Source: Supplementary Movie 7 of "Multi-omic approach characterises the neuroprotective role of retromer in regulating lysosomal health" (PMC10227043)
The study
Retromer is a protein complex that sorts membrane proteins through endosomes and lysosomes; VPS35 is one of its core subunits. The authors delete VPS35 in the human neuroglioma cell line H4 and use proteomics, RNA sequencing and microscopy to test what this does to lysosomes.

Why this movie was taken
It is part of a live-imaging comparison of wild-type and VPS35-knockout H4 cells; this file is the knockout, whole-cell view, both channels merged. The cell is co-transfected with LAMP1-GFP (green, late endosome and lysosome membranes) and mCherry-LC3 (red, autophagy marker). The authors treat compartments carrying both markers as autolysosomes. Spinning disk confocal at 37 °C, one panel. The methods mention amino acid- and serum-free medium or full medium; which was used here is not stated. The printed clock runs from 0:00:00 to 0:05:01 (about 5 min); the methods give about 2 frames per second. Scale bar 5 µm.

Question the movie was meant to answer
How do the LAMP1- and LC3-labelled compartments behave over time in a cell without VPS35, in shape, movement and any tubule formation or splitting?

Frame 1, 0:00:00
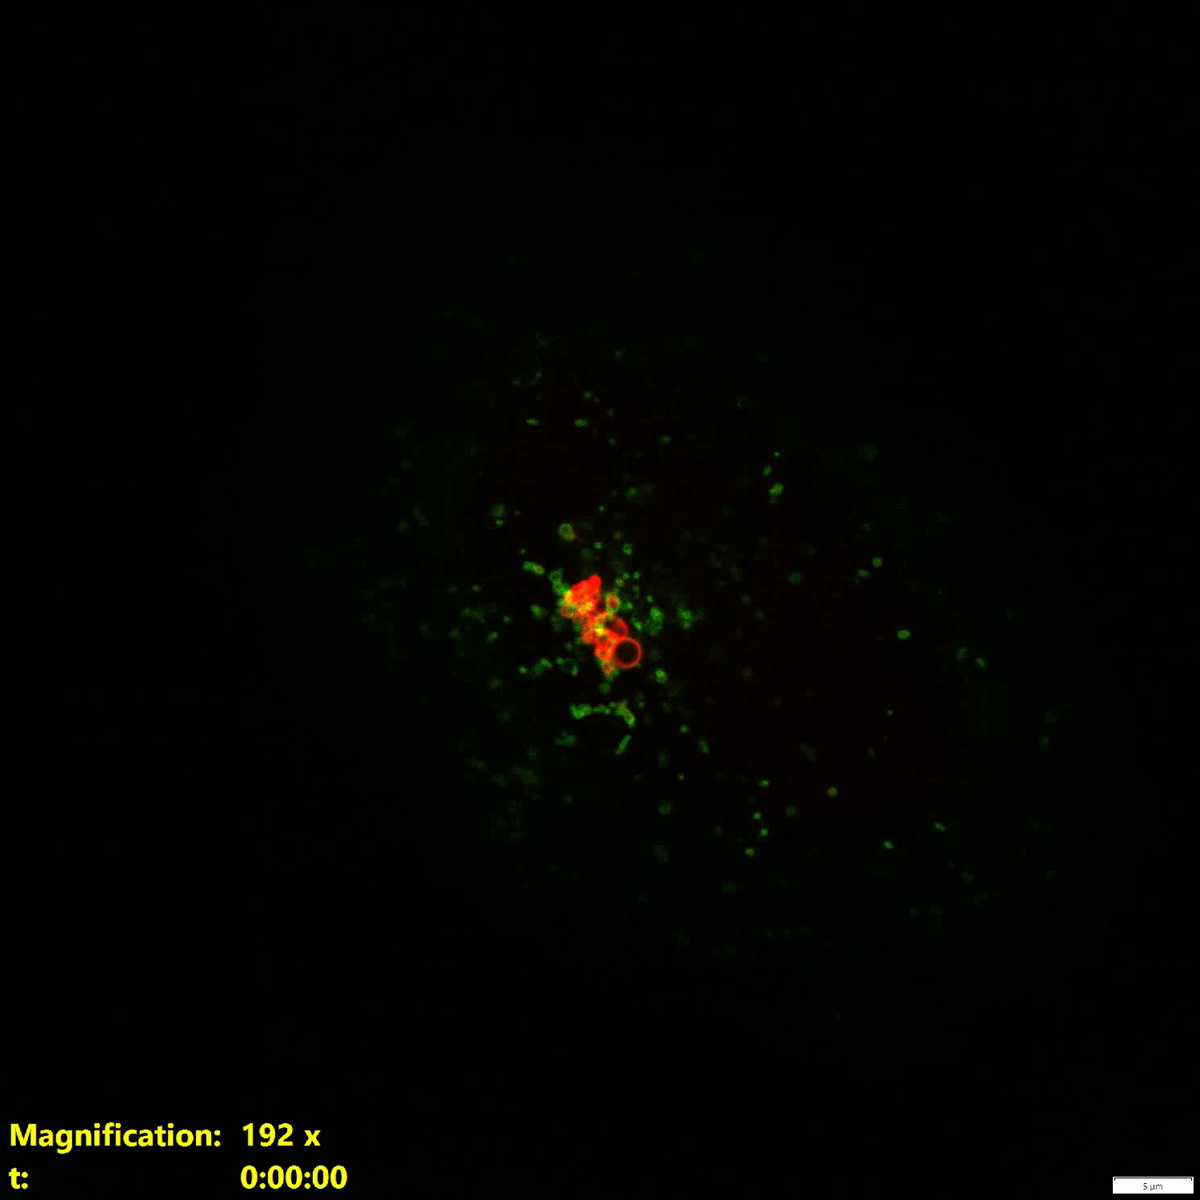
This H4 cell lacks VPS35, so it cannot assemble working Retromer, the coat that normally gathers membrane proteins on endosomes and lysosomes into tubules and returns them to the Golgi or plasma membrane. LAMP1 sits in the limiting membrane of late endosomes and lysosomes. Lipidated LC3 coats autophagosomes, and LC3 on their inner membrane is degraded after fusion with lysosomes. In other cells, autolysosomes then extend LAMP1-bearing tubules, drawn out by kinesin-1 and cut into proto-lysosomes (PMC6697732); the movie tests whether tubulation, splitting and movement still occur here.

At the start, the LC3-positive membrane is concentrated in one cluster about 6 µm long, lying over one flank of the nucleus, which diffuse LC3 faintly fills; the microtubule-organising centre is probably close by. Several members carry LAMP1 too, making them autolysosomes by the authors' criterion. The largest is a hollow vesicle nearly 2 µm across, whose rim carries strong LC3 and only a weak, though complete, ring of LAMP1. It could be a swollen autolysosome or a single membrane that acquired LC3 directly; expression level could also contribute. Small LAMP1 rings and dots, mostly with little LC3, surround the cluster and thin out toward the periphery. Just beside it, LAMP1 marks elongated, branched profiles, which may be true tubules or lysosomes touching in a row; only their movement can tell.

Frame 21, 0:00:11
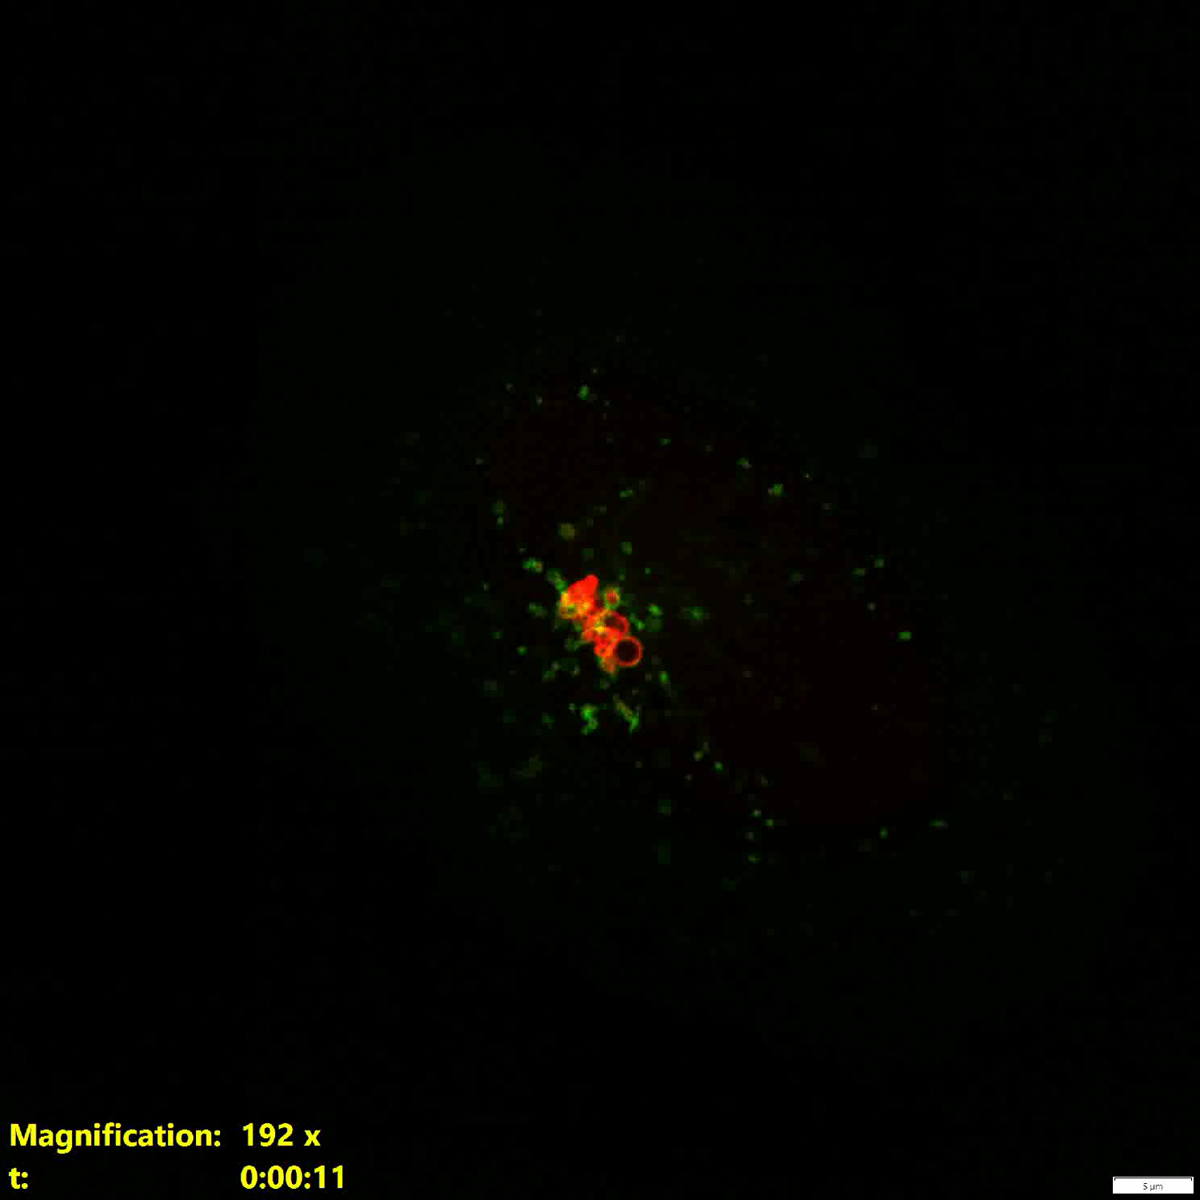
The small LAMP1 compartments are being moved and rearranged within seconds, while the LC3-rich cluster stays put, its large hollow vesicle keeping the same size, place and LC3-coated rim. The cluster is probably held by contacts between members, crowding or tethering near the microtubule-organising centre; nearby lysosomes are free to be pulled by dynein and kinesin.

The clearest change is in the elongated LAMP1 profile beside the cluster. Its thin link is lost within about the first five seconds, and the far half regroups into a short clump lying at an angle to its former direction, while the near half remains an elongated piece with some LC3. Such quick separation into dots favours a row of touching lysosomes for the linked part, but scission of a thin tubule, or the link leaving the focal plane, would look similar. The near piece could still be a real tubule. Weaker LAMP1 dots at the periphery should not be read as lost lysosomes, since image quality also drops.

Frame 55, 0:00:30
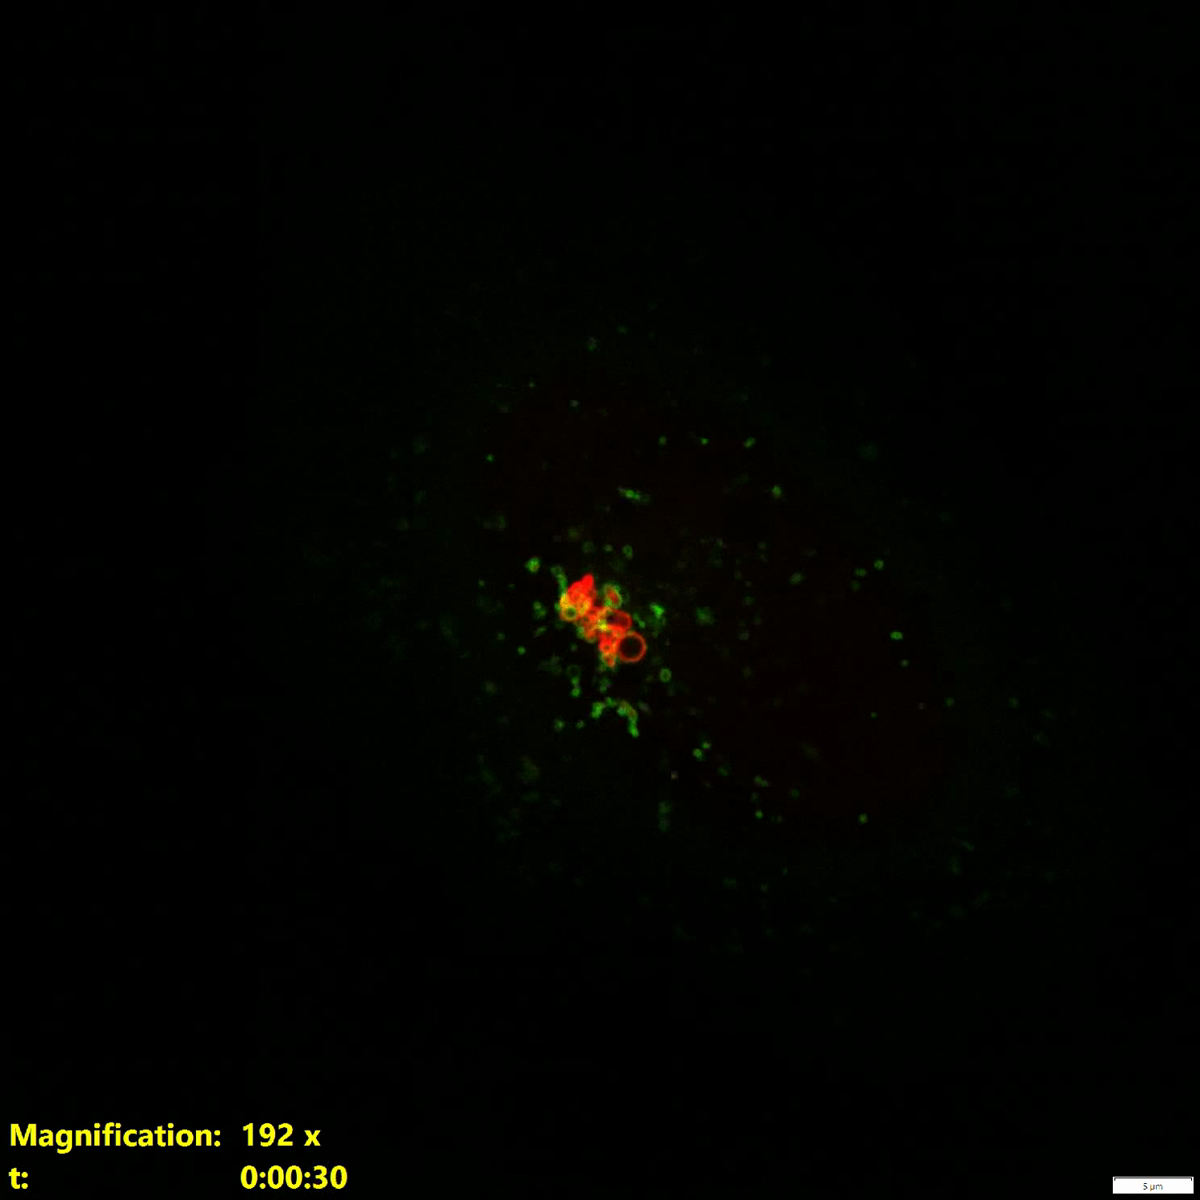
The LAMP1 compartments below the LC3-rich cluster are regrouping rather than steadily breaking up. The far clump spreads into several separate dots and rings, then in the last few seconds before 30 s a beaded arch of LAMP1 again spans the gap to the elongated piece. The return of a link so soon after it was lost weakens scission as the explanation for the earlier loss. Lysosomes that touch and part while being moved along microtubules, or a link passing through the focal plane, fit better, though a newly extended tubule or a fusion cannot be excluded. The elongated piece itself keeps its shape and LC3 throughout, so it remains the best candidate for a real autolysosomal tubule; no bud is seen to leave it.

The large hollow vesicle keeps its size but shifts by a few tenths of a micrometre, so its attachment to the cluster is flexible. Beside the cluster, an LC3-filled body within a LAMP1 rim becomes more elongated, consistent with an autolysosome holding undegraded LC3.

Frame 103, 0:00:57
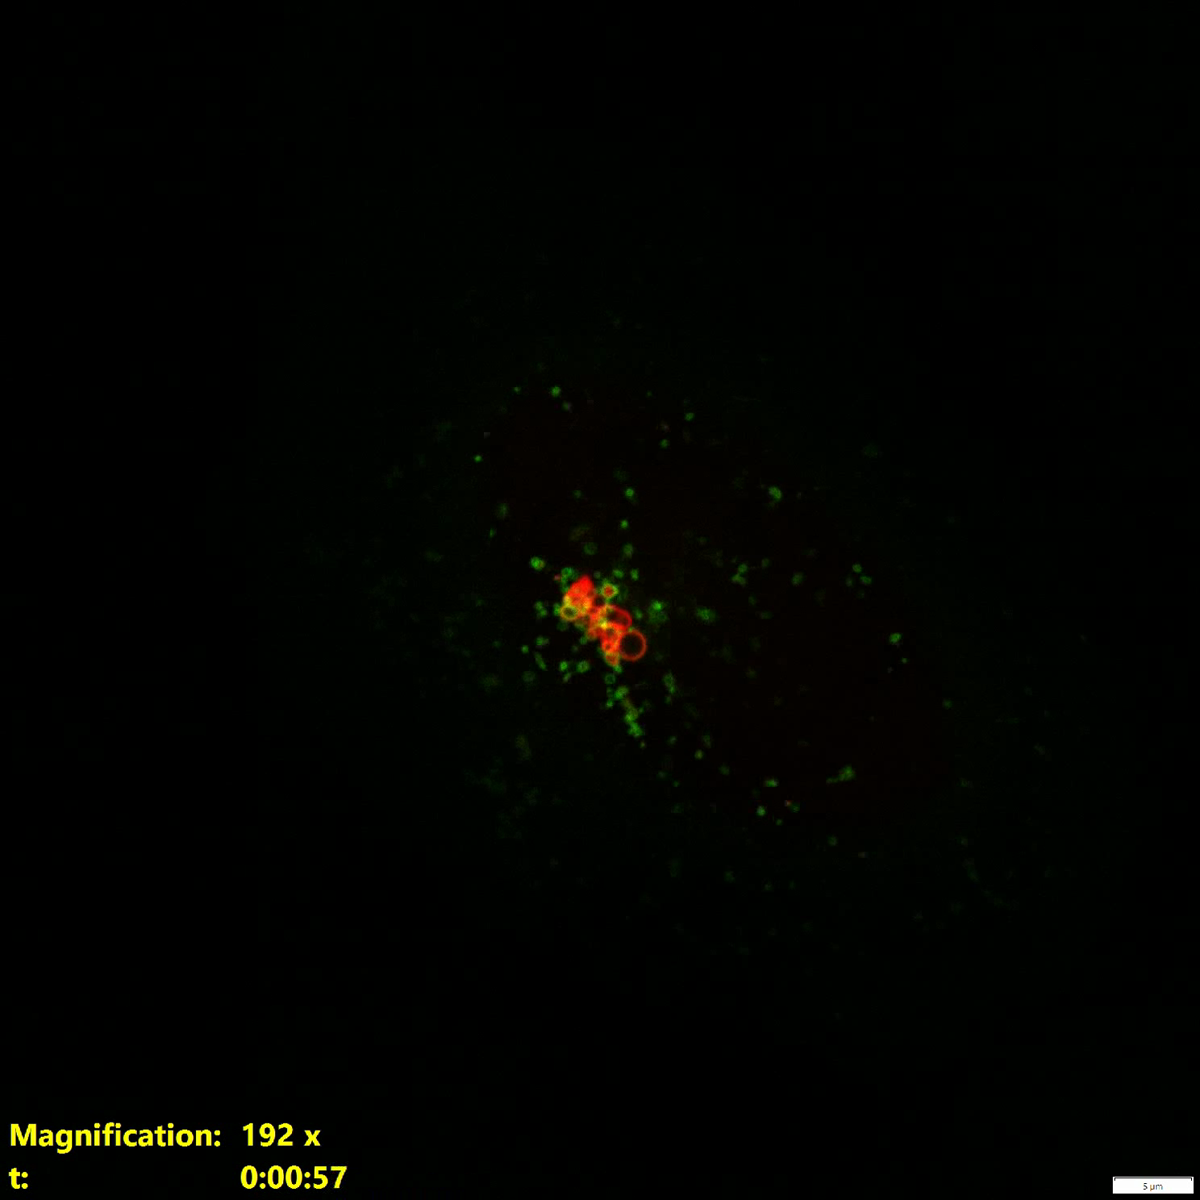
The LAMP1 membranes around the stationary LC3-rich cluster keep remodelling, and one now makes the best candidate so far for a transient tubule. From a bright LAMP1 compartment on the nuclear side of the cluster, a thin process reaches outward roughly 1.2 µm by about 34 s, pointing at a separate LAMP1 patch some 3 µm away. It is still there at 43 s, faint signal briefly bridges the whole gap near 45 s, and separate dots remain by about 48 s. A tubule pulled along a microtubule and then cut or retracted would do this, so tubulation may persist without Retromer; lysosomes briefly aligned on one track could look the same, and no scission is resolved.

Below the cluster, the arch disperses and the elongated piece becomes a beaded chain of small rings pointing toward the cluster. That weakens my earlier reading of it as a tubule and favours touching lysosomes. The LC3-filled body is round again, so its elongation was reversible or a change in orientation. The large hollow vesicle remains intact, with no clear gain of LAMP1.

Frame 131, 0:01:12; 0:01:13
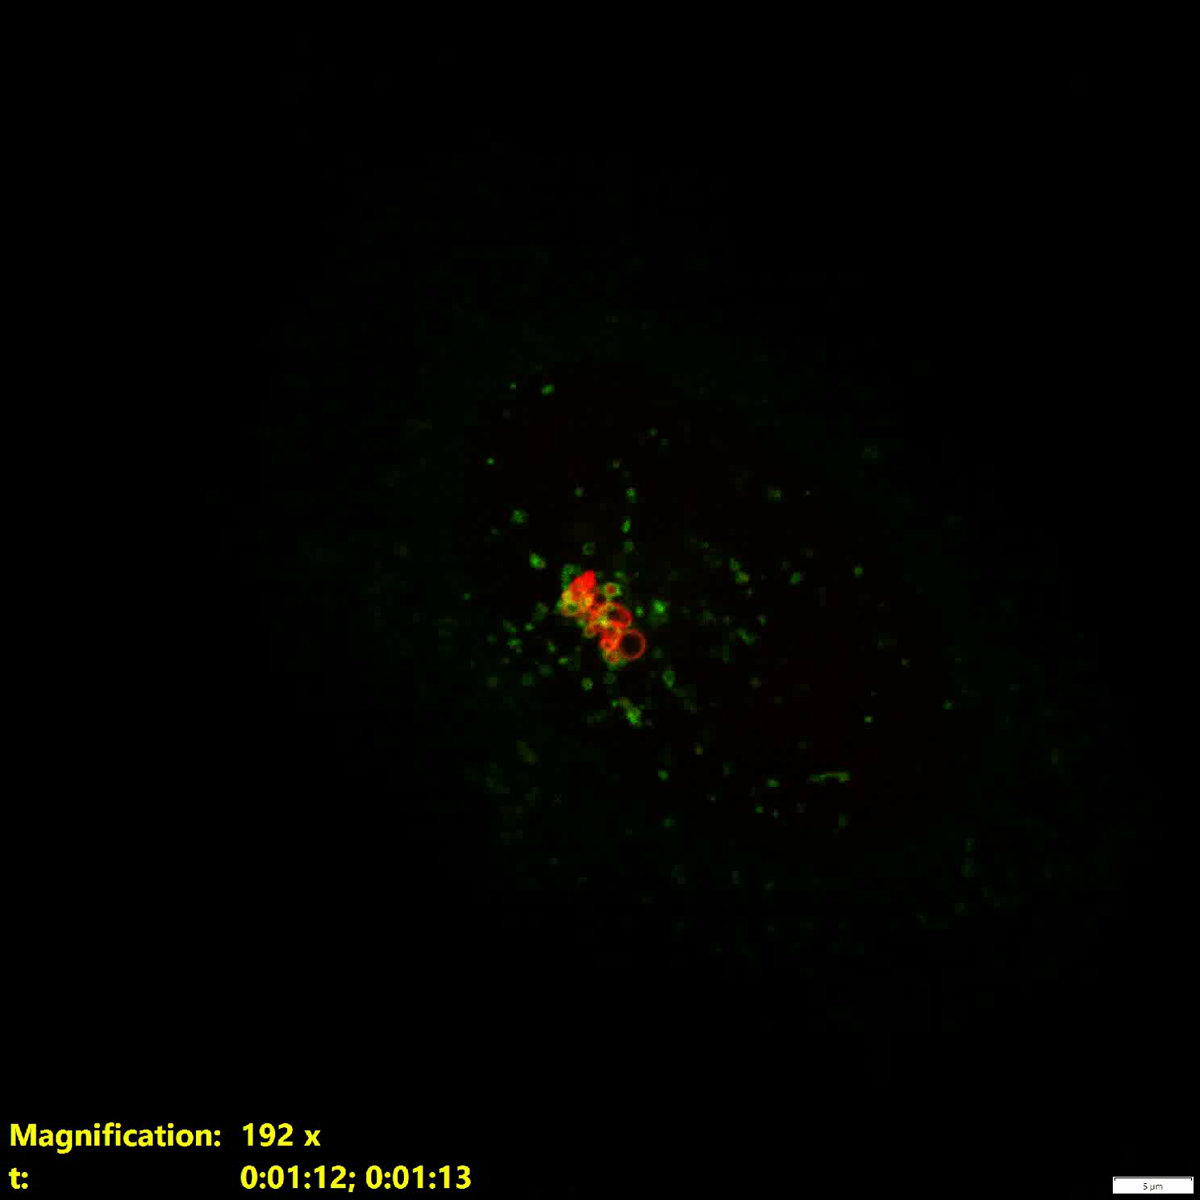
A small LC3-positive dot is drawn to a LAMP1 compartment beside the cluster's upper end, the first event here to bring the two markers together along a thin membrane process. The dot sits about 1.3 µm from the compartment, which already holds weak LC3, until 1:05. Near 1:07 a continuous LAMP1 strand about 1.5 µm long joins the compartment to the LAMP1 chain lying on the cluster; the dot reaches the compartment within about 2 s, and the strand is gone by 1:08. A tubule reeled in with its LC3 would do this, as would an autophagic vesicle carried along a microtubule. The compartment's LC3 does not stay raised afterwards, so delivery is not shown.

About 15 µm away, over the far part of the nucleus, another LAMP1 compartment gives the strongest evidence so far that membranes can form tubules without VPS35. A rounded body and tail together measure about 2 µm until 1:07, then by 1:10 about 2.4 µm, and swing through roughly 35°. Staying continuous while turning fits one tubule better than lysosomes in a row; a motor pulling the tip is a likely cause. LC3 there is at most faint, and no scission is seen.

Below the cluster, the beaded chain gathers into a shorter clump by about 1:07, which supports touching lysosomes there. The cluster and its large vesicle are essentially unchanged.

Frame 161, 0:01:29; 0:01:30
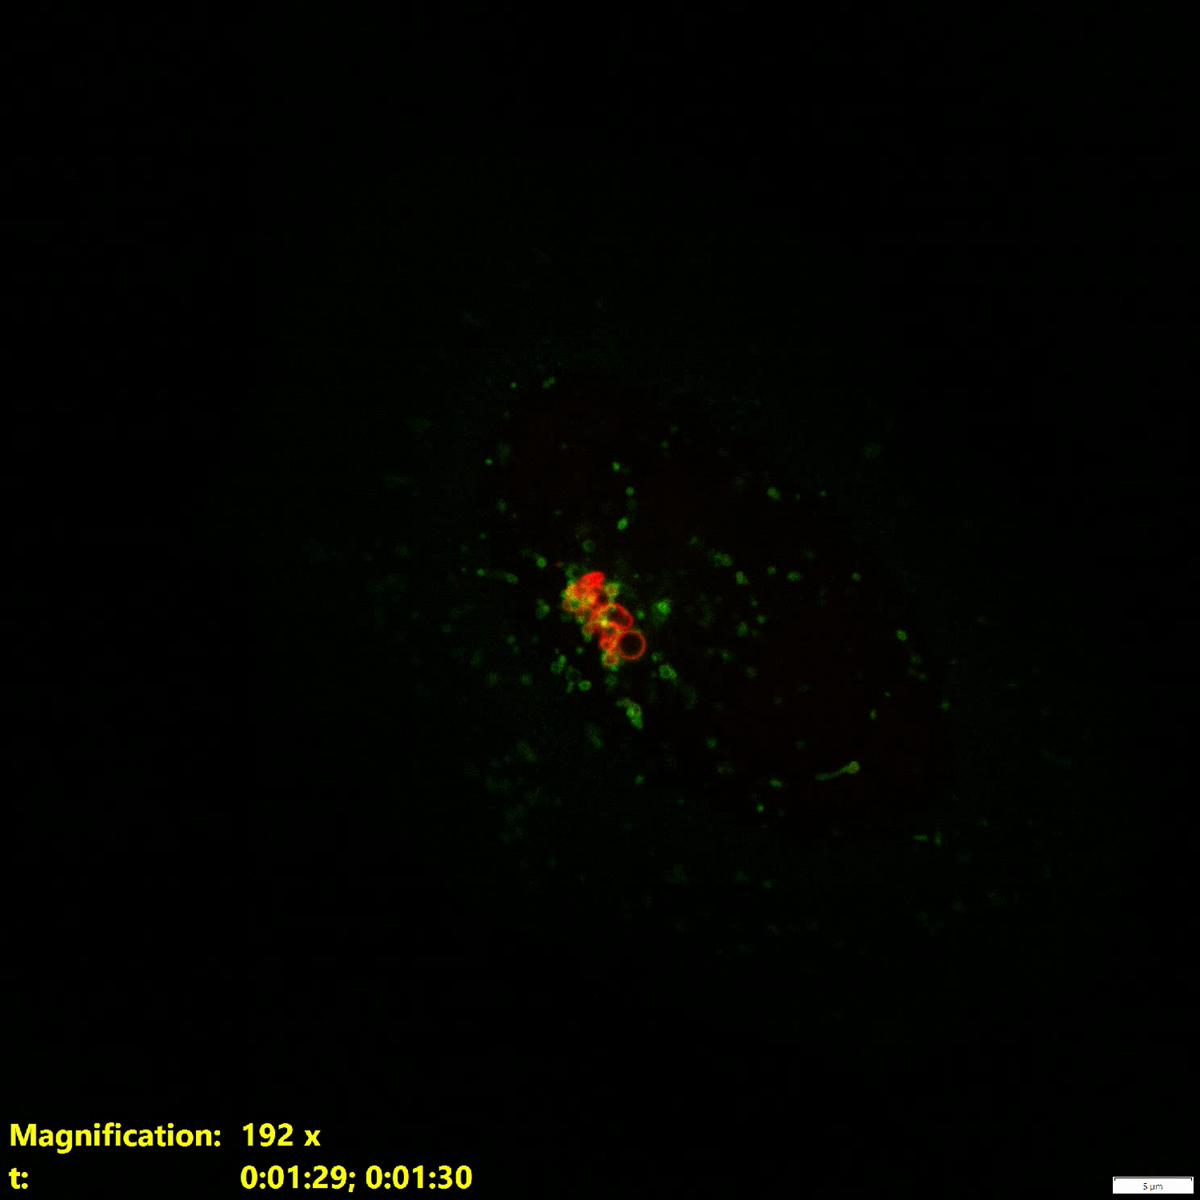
The distant LAMP1 compartment keeps its tubule and now meets the authors' criterion for an autolysosome. Between about 1:26 and 1:29 a spot of LC3 brightens in its rounded body, well above other LAMP1 compartments of this size away from the cluster, while the tail stays nearly free of LC3. LC3-bearing membrane may have joined it, or a spot already present may have turned into focus. Body and tail together lengthen from about 2.3 µm near 1:16 to 2.8 µm by 1:29. That continuity is hard to explain by touching lysosomes, so VPS35 is probably not strictly required to form a short tubule on an LC3-positive compartment. No fragment is seen to leave it.

On the cytoplasmic side of the cluster, a LAMP1 compartment runs toward the cluster from about 1:28, covering over 1 µm at roughly 0.7 µm per second, a speed typical of microtubule motors and probably dynein here. It trails a faint link, too long to be blur at that speed; it could be a tail or a dim neighbour.

The clump below the cluster stays compact. The uppermost LC3-rich body broadens and tilts, showing some flexibility within the anchored cluster, but the large hollow vesicle is unchanged.

